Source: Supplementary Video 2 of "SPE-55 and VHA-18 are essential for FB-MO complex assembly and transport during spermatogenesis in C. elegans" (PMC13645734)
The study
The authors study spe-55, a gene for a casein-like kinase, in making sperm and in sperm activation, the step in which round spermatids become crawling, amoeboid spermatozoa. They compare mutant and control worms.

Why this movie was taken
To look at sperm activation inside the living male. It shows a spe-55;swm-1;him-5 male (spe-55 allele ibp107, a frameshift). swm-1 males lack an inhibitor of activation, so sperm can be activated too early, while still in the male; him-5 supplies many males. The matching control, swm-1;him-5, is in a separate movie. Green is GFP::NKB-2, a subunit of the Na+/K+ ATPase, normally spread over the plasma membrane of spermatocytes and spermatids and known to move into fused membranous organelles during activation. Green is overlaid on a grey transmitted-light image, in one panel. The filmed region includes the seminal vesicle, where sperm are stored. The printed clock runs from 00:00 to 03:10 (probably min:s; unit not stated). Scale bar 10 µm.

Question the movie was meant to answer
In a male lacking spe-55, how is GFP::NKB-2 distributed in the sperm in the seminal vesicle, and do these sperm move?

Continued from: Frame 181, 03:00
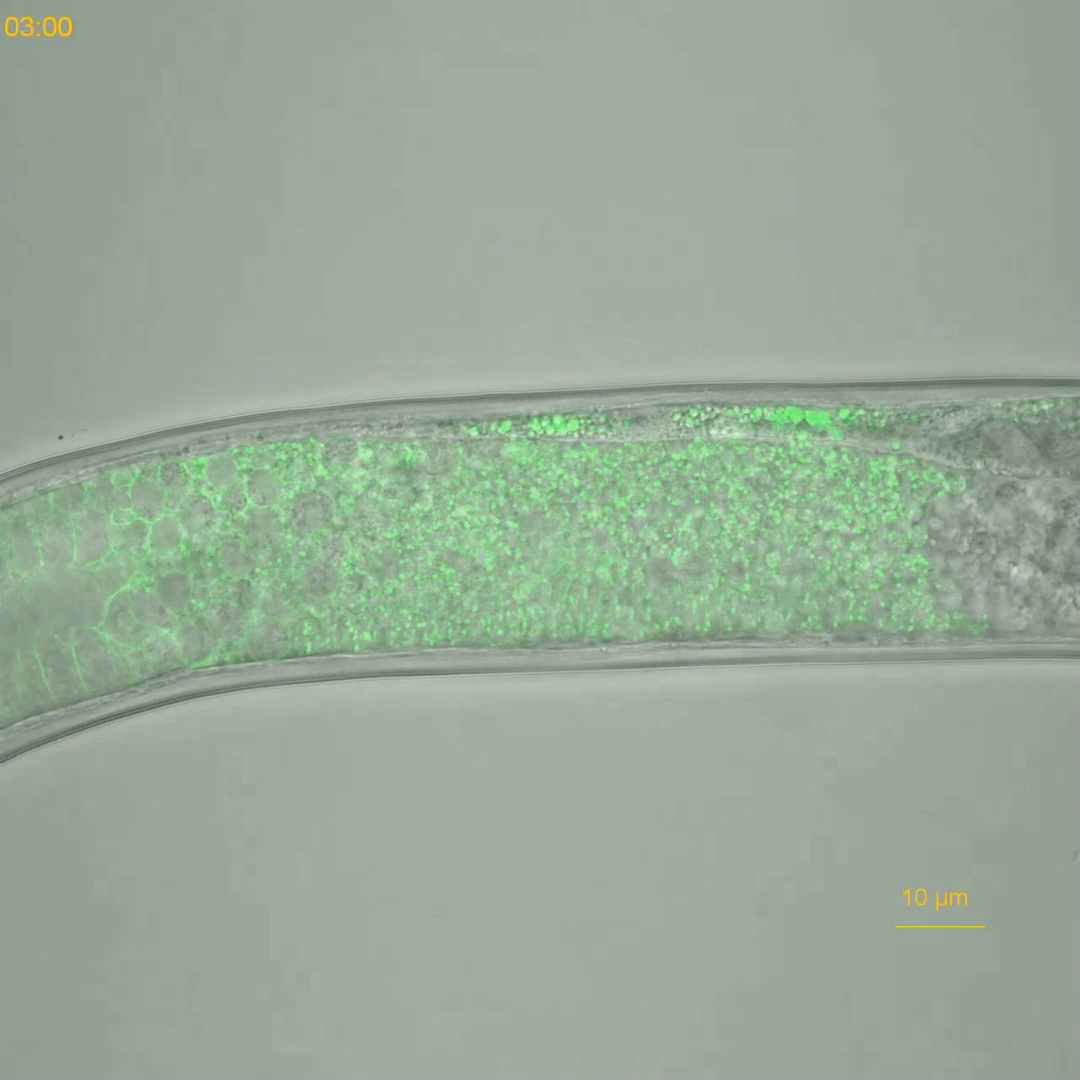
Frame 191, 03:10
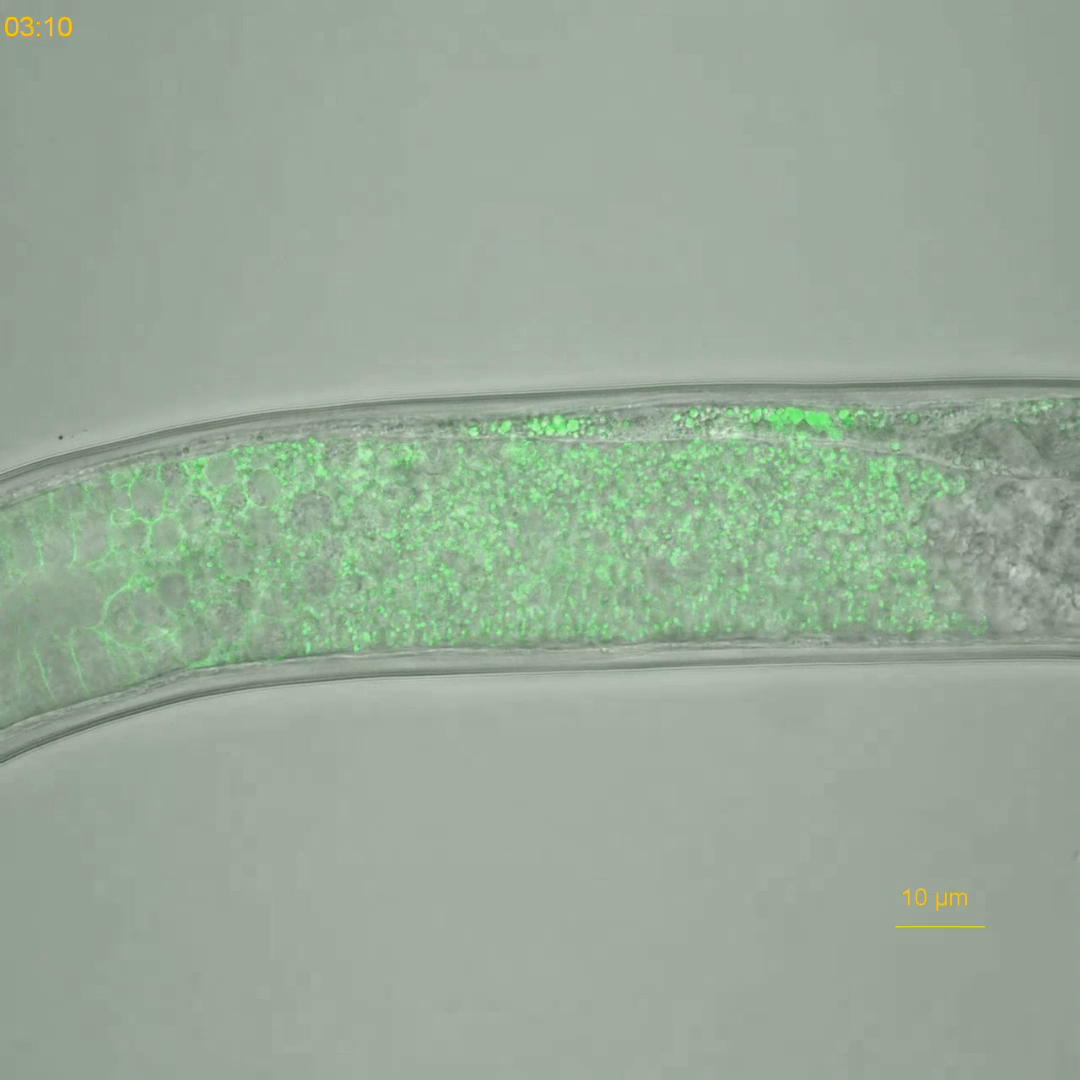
The stored sperm end the movie as they began, packed in place and not crawling. Ten seconds is too short to test slow crawling on its own, but it lets much of the NKB-2 pattern be matched almost spot for spot. The patch that earlier formed a C near the gonad wall, now filled in, stays where it was, as do the gap deep in the vesicle and the short tongue of label along the opposite wall.

So in this male NKB-2 sits in stable spots and one-sided arcs, while the probable spermatocytes farther from the store keep continuous outlines, and no sustained crawling appears over the whole recording. In the companion swm-1;him-5 control, sperm with similar crescents do shift and change shape inside the vesicle, so early activation without SWM-1 can give moving sperm when SPE-55 is present. The simplest reading is that sperm lacking SPE-55 start activation, probably fusing membranous organelles and polarising, but stop short of MSP-driven motility. Fusion is inferred from NKB-2 alone and pseudopods are unresolved. The control vesicle is also less tightly packed, so crowding may add to the immobility.

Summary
The male gonad makes sperm in sequence: spermatocytes divide and bud off spermatids, which the seminal vesicle stores. SWM-1 normally keeps stored spermatids from responding early to proteases. Without it they can activate inside the male, fusing membranous organelles and building an MSP-driven pseudopod. In this male, which also lacks SPE-55, probable spermatocytes far from the store keep NKB-2 in continuous outlines; around some round cells at the junction the outlines fade late in the movie, with focal drift. The stored sperm carry NKB-2 in spots and short arcs, patchy in the smeared image at 00:00 and well resolved from 01:00. Some arcs are C-shaped and about sperm-sized, as if label lay on one side of the cell. The pattern does not spread back into rings by 03:10, so any redistribution probably came before filming. The sperm hold their places. Near the vas deferens they slide by less than half a micrometre, and the vas deferens tissue slides with them, so this is not crawling. The sperm probably began activation, with some organelle fusion and polarity, but did not become motile.

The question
GFP::NKB-2 sits in discrete spots and short, sometimes one-sided arcs in the stored sperm, not in even membrane rings, and the sperm show no sustained crawling. The distribution is clear for the population at 01:00, 02:00 and 02:30; the one-sided arrangement is best seen in single arcs from 01:30 to 02:30. Comparing 01:00, 02:00 and 03:10 rules out crawling at the several micrometres per minute known from sperm in the uterus [PMC5490939], but dense packing and focal drift could hide jostling or small pseudopods. In the companion swm-1;him-5 movie, sperm with similar crescents shift and change shape inside the vesicle, which supports a need for SPE-55 in motility. That control is less tightly packed and was imaged more slowly, and neither movie proves organelle fusion, so a fusion marker and isolated sperm are still needed.

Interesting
1. NKB-2 changes from outlines to spots over a short stretch of gonad, beside the probable spermatocytes. New spermatids may fuse their organelles soon after budding, or NKB-2 may be missorted as they form. The position is fairly certain, the cause is not. Staging single cells with DNA and fusion markers, in spe-55 males with and without SWM-1, would test this.

2. Distinct NKB-2 spots become more numerous toward the vas deferens, from about 0.13 to 0.21 per square micrometre of the store at 01:30, though their peak brightness barely differs. Sperm there may be older, or may meet more signal, since the activating protease TRY-5 is made most strongly in the valve and also in the vas deferens [PMC3219595]. Confidence is modest because depth and cell density also vary along the gonad. Counting spots per sperm in three-dimensional stacks would help.

3. Smooth round bodies 4 to 5 µm across by the printed bar, about twice the width of a sperm-sized arc, sit among the spots at the junction. They could be residual bodies or late spermatocytes. Similar bodies also appear in the swm-1;him-5 control, so they need not reflect loss of SPE-55. DNA and tubulin markers would show what they are.

